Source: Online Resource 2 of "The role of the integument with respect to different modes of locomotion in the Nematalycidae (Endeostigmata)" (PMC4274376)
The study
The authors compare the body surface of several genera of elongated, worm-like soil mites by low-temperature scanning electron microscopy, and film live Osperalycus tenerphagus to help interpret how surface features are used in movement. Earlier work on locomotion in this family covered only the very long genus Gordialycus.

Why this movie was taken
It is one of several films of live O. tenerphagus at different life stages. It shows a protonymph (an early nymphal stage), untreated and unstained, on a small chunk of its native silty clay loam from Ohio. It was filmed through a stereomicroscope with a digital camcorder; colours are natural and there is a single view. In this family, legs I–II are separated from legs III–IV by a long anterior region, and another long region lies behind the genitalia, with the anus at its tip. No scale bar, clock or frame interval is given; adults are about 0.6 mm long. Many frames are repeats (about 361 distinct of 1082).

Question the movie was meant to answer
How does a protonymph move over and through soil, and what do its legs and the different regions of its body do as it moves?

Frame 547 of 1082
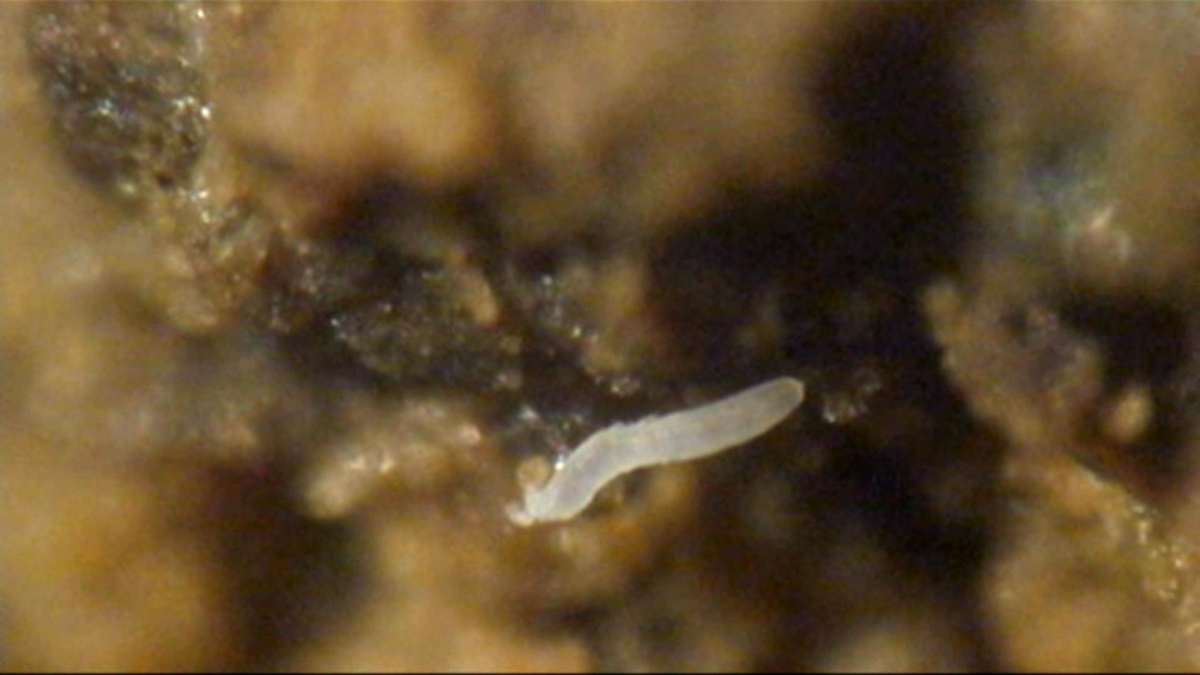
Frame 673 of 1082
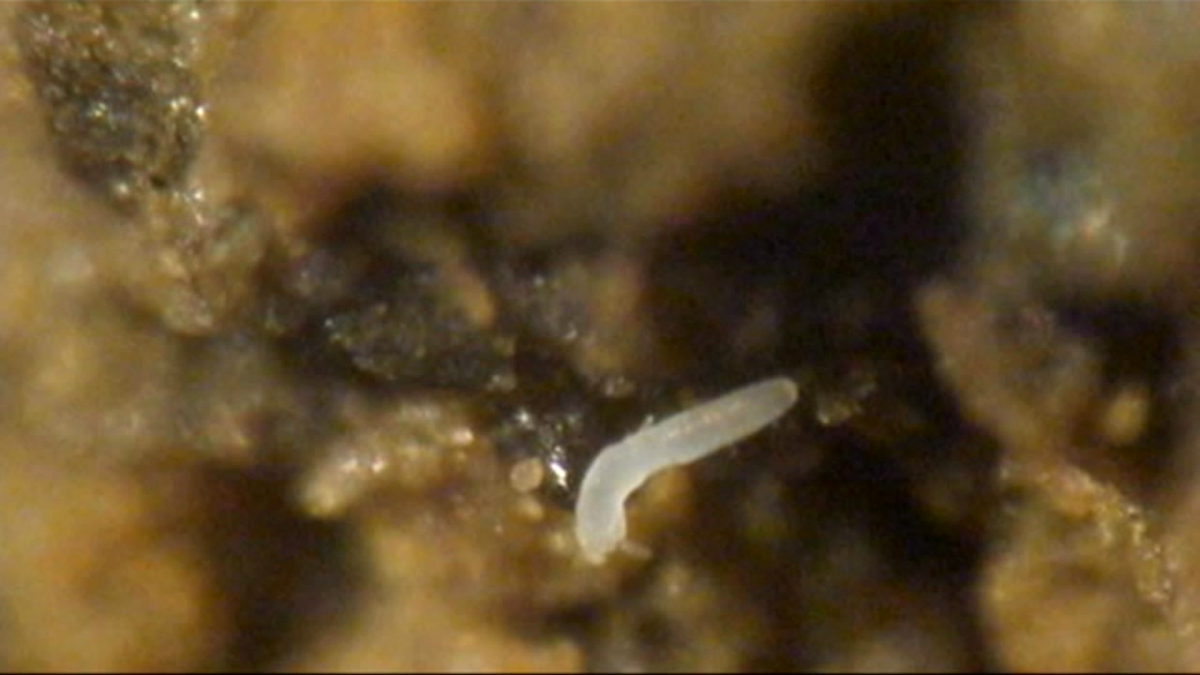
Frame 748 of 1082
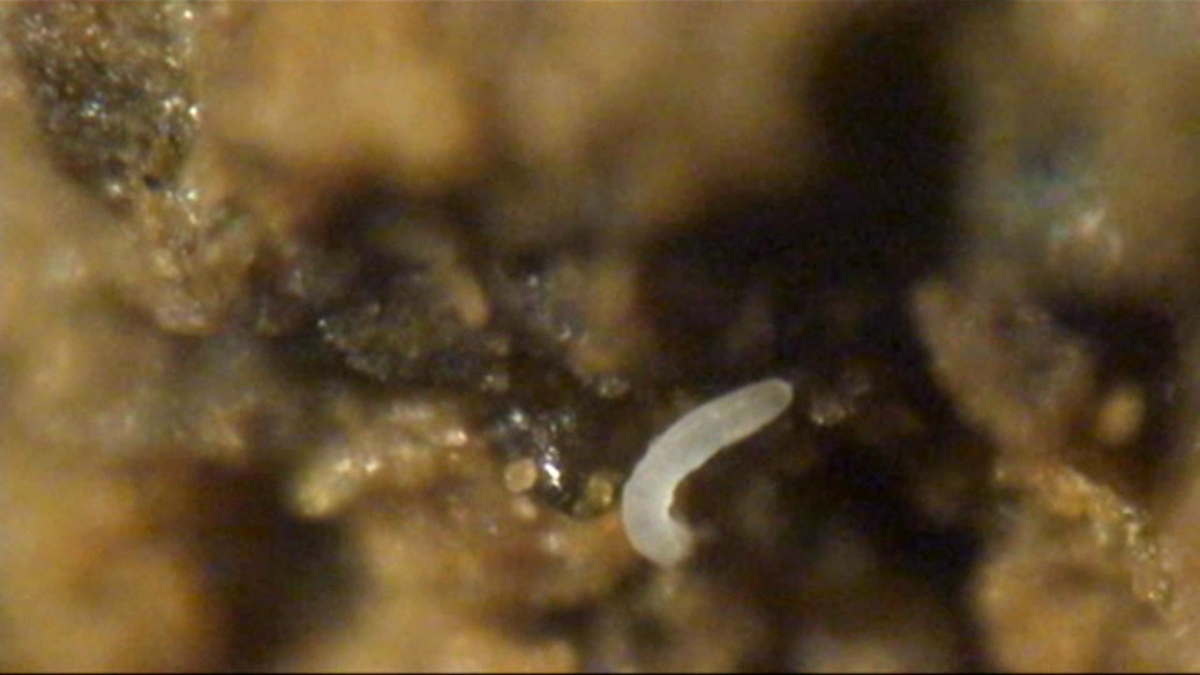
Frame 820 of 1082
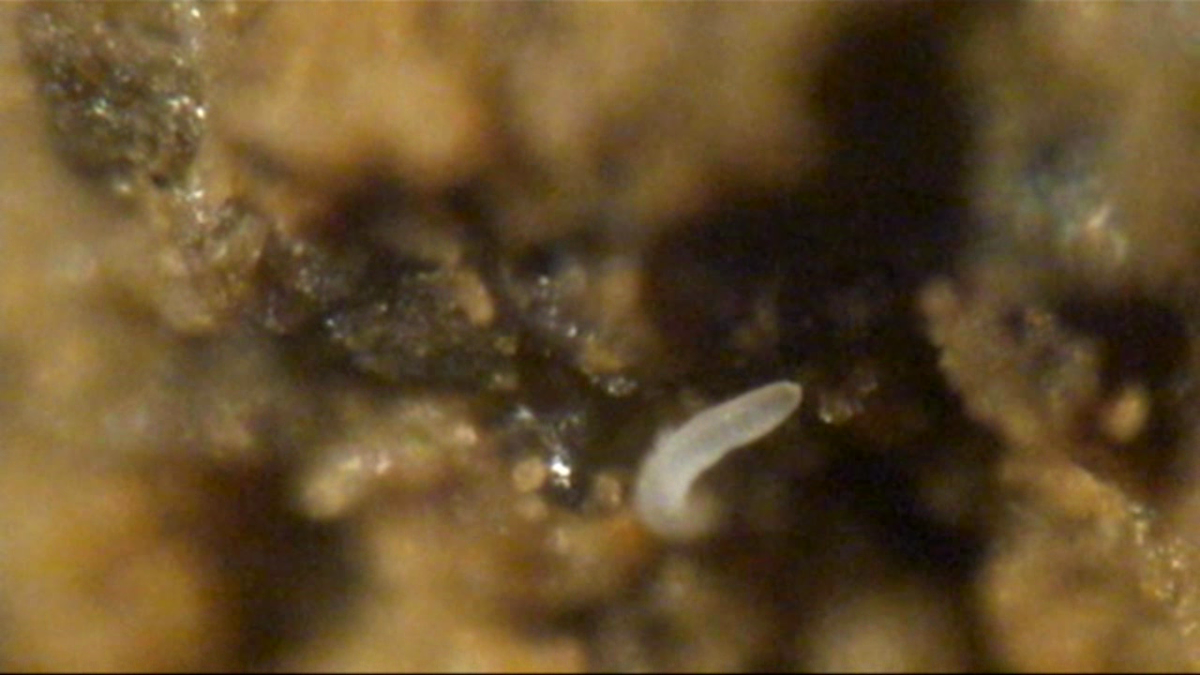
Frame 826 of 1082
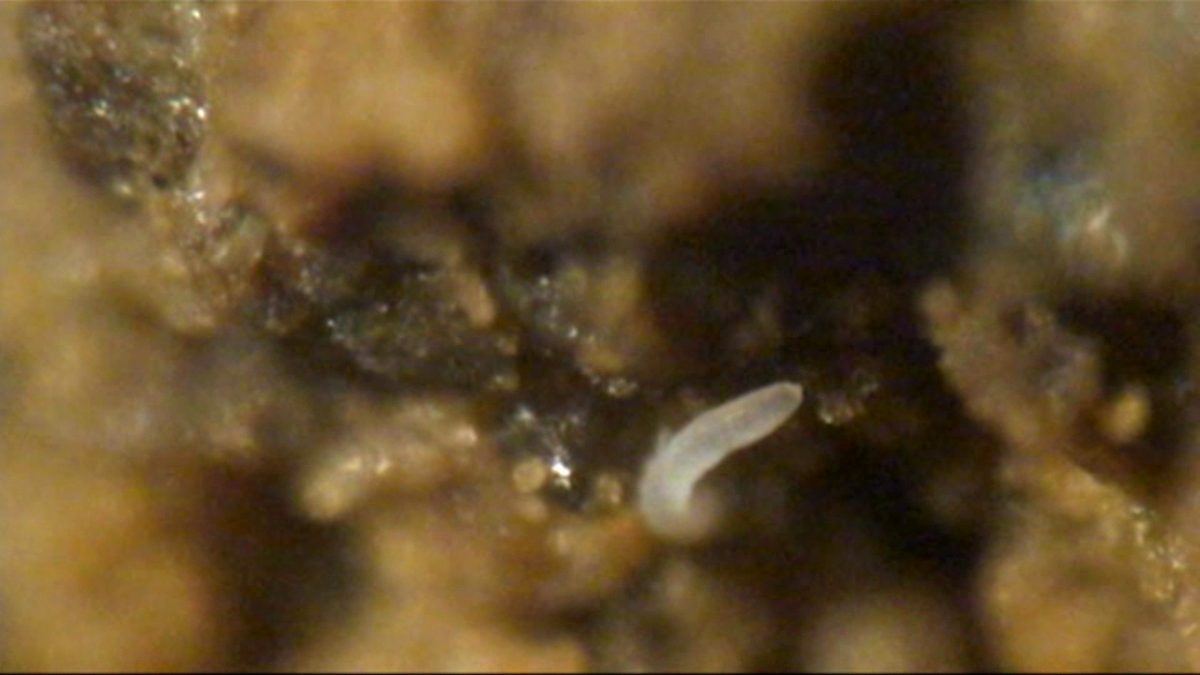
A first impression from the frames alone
Rear legs may follow the front legs' beat but skip cycles. The notes record front-leg reaches about every 20 frames, roughly in antiphase (ahead near 548, 569, 589; sideways near 557, 579, 600; inner side near 652, 671, 690, 709, 729), with no travel. Legs III-IV were called irregular, but the forward one of the pair rises near 865, 885 and 925, spacings of about 20 and 40 frames. Rear-leg lifts near 693 and 705-713 also fall close to front reaches near 690 and 709. One shared stepping rhythm, with rear cycles dropped when no foothold is met, would differ from independent searching. The sample is small: the lifts near 743, 755 and 797 fit less well, repeated frames leave only about 6-7 distinct images per cycle, and refocusing hides some lifts.

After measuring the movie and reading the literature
Rear legs not shown to share front beat
In one film of a young worm-like soil mite, the front legs reach about every twenty video frames, but twelve rear-leg lifts show no preferred timing against a beat of that length, so a shared stepping rhythm is not shown, though weak or brief linkage cannot be ruled out.

The tests this claim needs most were not possible or not done: blind scoring of each leg, a clock, and a view of all eight legs. What follows concerns one animal.

The front legs do beat. Nine side reaches between 557 and 728 are 18-27 file frames apart, with forward reaches roughly between them. Head-region pixels repeat at about 20 frames at 545-609 and 22 at 105-185. Smooth motion and no three-frame signature make copied frames an unlikely cause. The automatic signal shows no clean period in four later windows, so the beat is not shown after 728.

The rear lifts are real, but the first reader pooled two legs. Following the outer edge of the body gives five lifts of the forward leg (628, 694, 866, 884, 923) and seven of the hinder one (674, 711, 744, 761, 804, 836, 945), one of them too faint for threshold. Later both stay out, at 981-1041 and 1011-1077.

Does the front beat time the lifts? In favour, 4 lifts at 628-711 fall at one phase, p 0.006; but they were picked after looking and mix two legs, and a fifth weak lift at 567 makes it p 0.075. Against, all 12 lifts show no preferred phase for periods of 17-24 frames, p 0.43. With 12 lifts this test finds a synthetic skipped beat 75% of the time at moderate jitter, 32% at larger jitter, and rarely with 5-7 lifts. The null is therefore only moderate evidence.

At 105-175 there are about four front reaches and no repeated rear lift, although the rear patch is not motionless and has a weak two-beat peak (0.18). The long late holds, with front reaches during them, do not look like one lift per beat. In Online Resource 4, the one other testable film, the front leg reaches about every 40 frames with almost no such power in legs III-IV; against this, leg IV correlates with the front tip (0.49, p reported as 0.00), apparently through one slow stroke. The two remaining films cannot be scored.

The shared rhythm is not supported, and weak or brief coupling is not excluded. Cause and mechanism are untested; foothold searching is inference. The paper says legs III-IV may anchor, tuck in or crawl, without timing, and its figures 2, 6 and 7 plot none. The nearest paper opened reports front legs loosely coupled in ball-rolling beetles. What is new is small: a rough period and separate lift times in one mite.

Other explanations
(1) One shared rhythm with dropped rear cycles, throughout: about 10%. For: 4 lifts at 628-711 at one phase; 865 and 884 about one beat apart; a weak lag-40 rear peak (0.18) at 105-185. Against: 12 lifts, p 0.43; long holds; about 4 front reaches at 105-175 without repeated rear lift; no beat-band rear motion in Online Resource 4.
(2) Weak or temporary coupling, for example at about 620-715 while the front turns, or through slow body waves: about 20%. For: the same 4 lifts; the L4 correlation in Online Resource 4. Against: 567 does not fit; the window was chosen after looking. Not excluded.
(3) Lifts made only by refocusing, rolling or bending: about 2% for all of them, though some are hidden or trimmed (near 815-825 and 1040-1055). Against: sharp leg shapes, 6-19 px against 4 px background.
(4) Period made by copied frames: about 1%.

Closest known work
Nearest opened: PMC7283283 (passages), dung beetles rolling balls, front legs decoupled or loosely coupled from middle and hind legs. Same: front legs not locked to the others. Differs: insect, another task, measured gait with contacts. PMC4274376 (opened): same film; flexible use of legs III-IV stated, no timing. Not opened, seen only in search results: PMC5704076 and PMC4697526 (cyclic front-leg search movements in stick insects); PMC11410187 (tardigrade leg tracking). What is left as new is only a rough front-leg period and separate L3 and L4 lift times in one nematalycid mite. Searches found no leg-timing study of this family among open papers by title and abstract.

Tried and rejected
Automatic front-leg scoring by principal components: worked at 105-185 and in part at 545-609, failed in four later windows because of bending and focus. First kymograph with a wider offset missed short lifts; redone as extension length. White top-hat leg detection: too many bright soil specks. Phase test after 728: no reliable front times. Not run: blind scoring, a test on legs of the other side (hidden), and a circular-shift test of front against rear at 105-175.

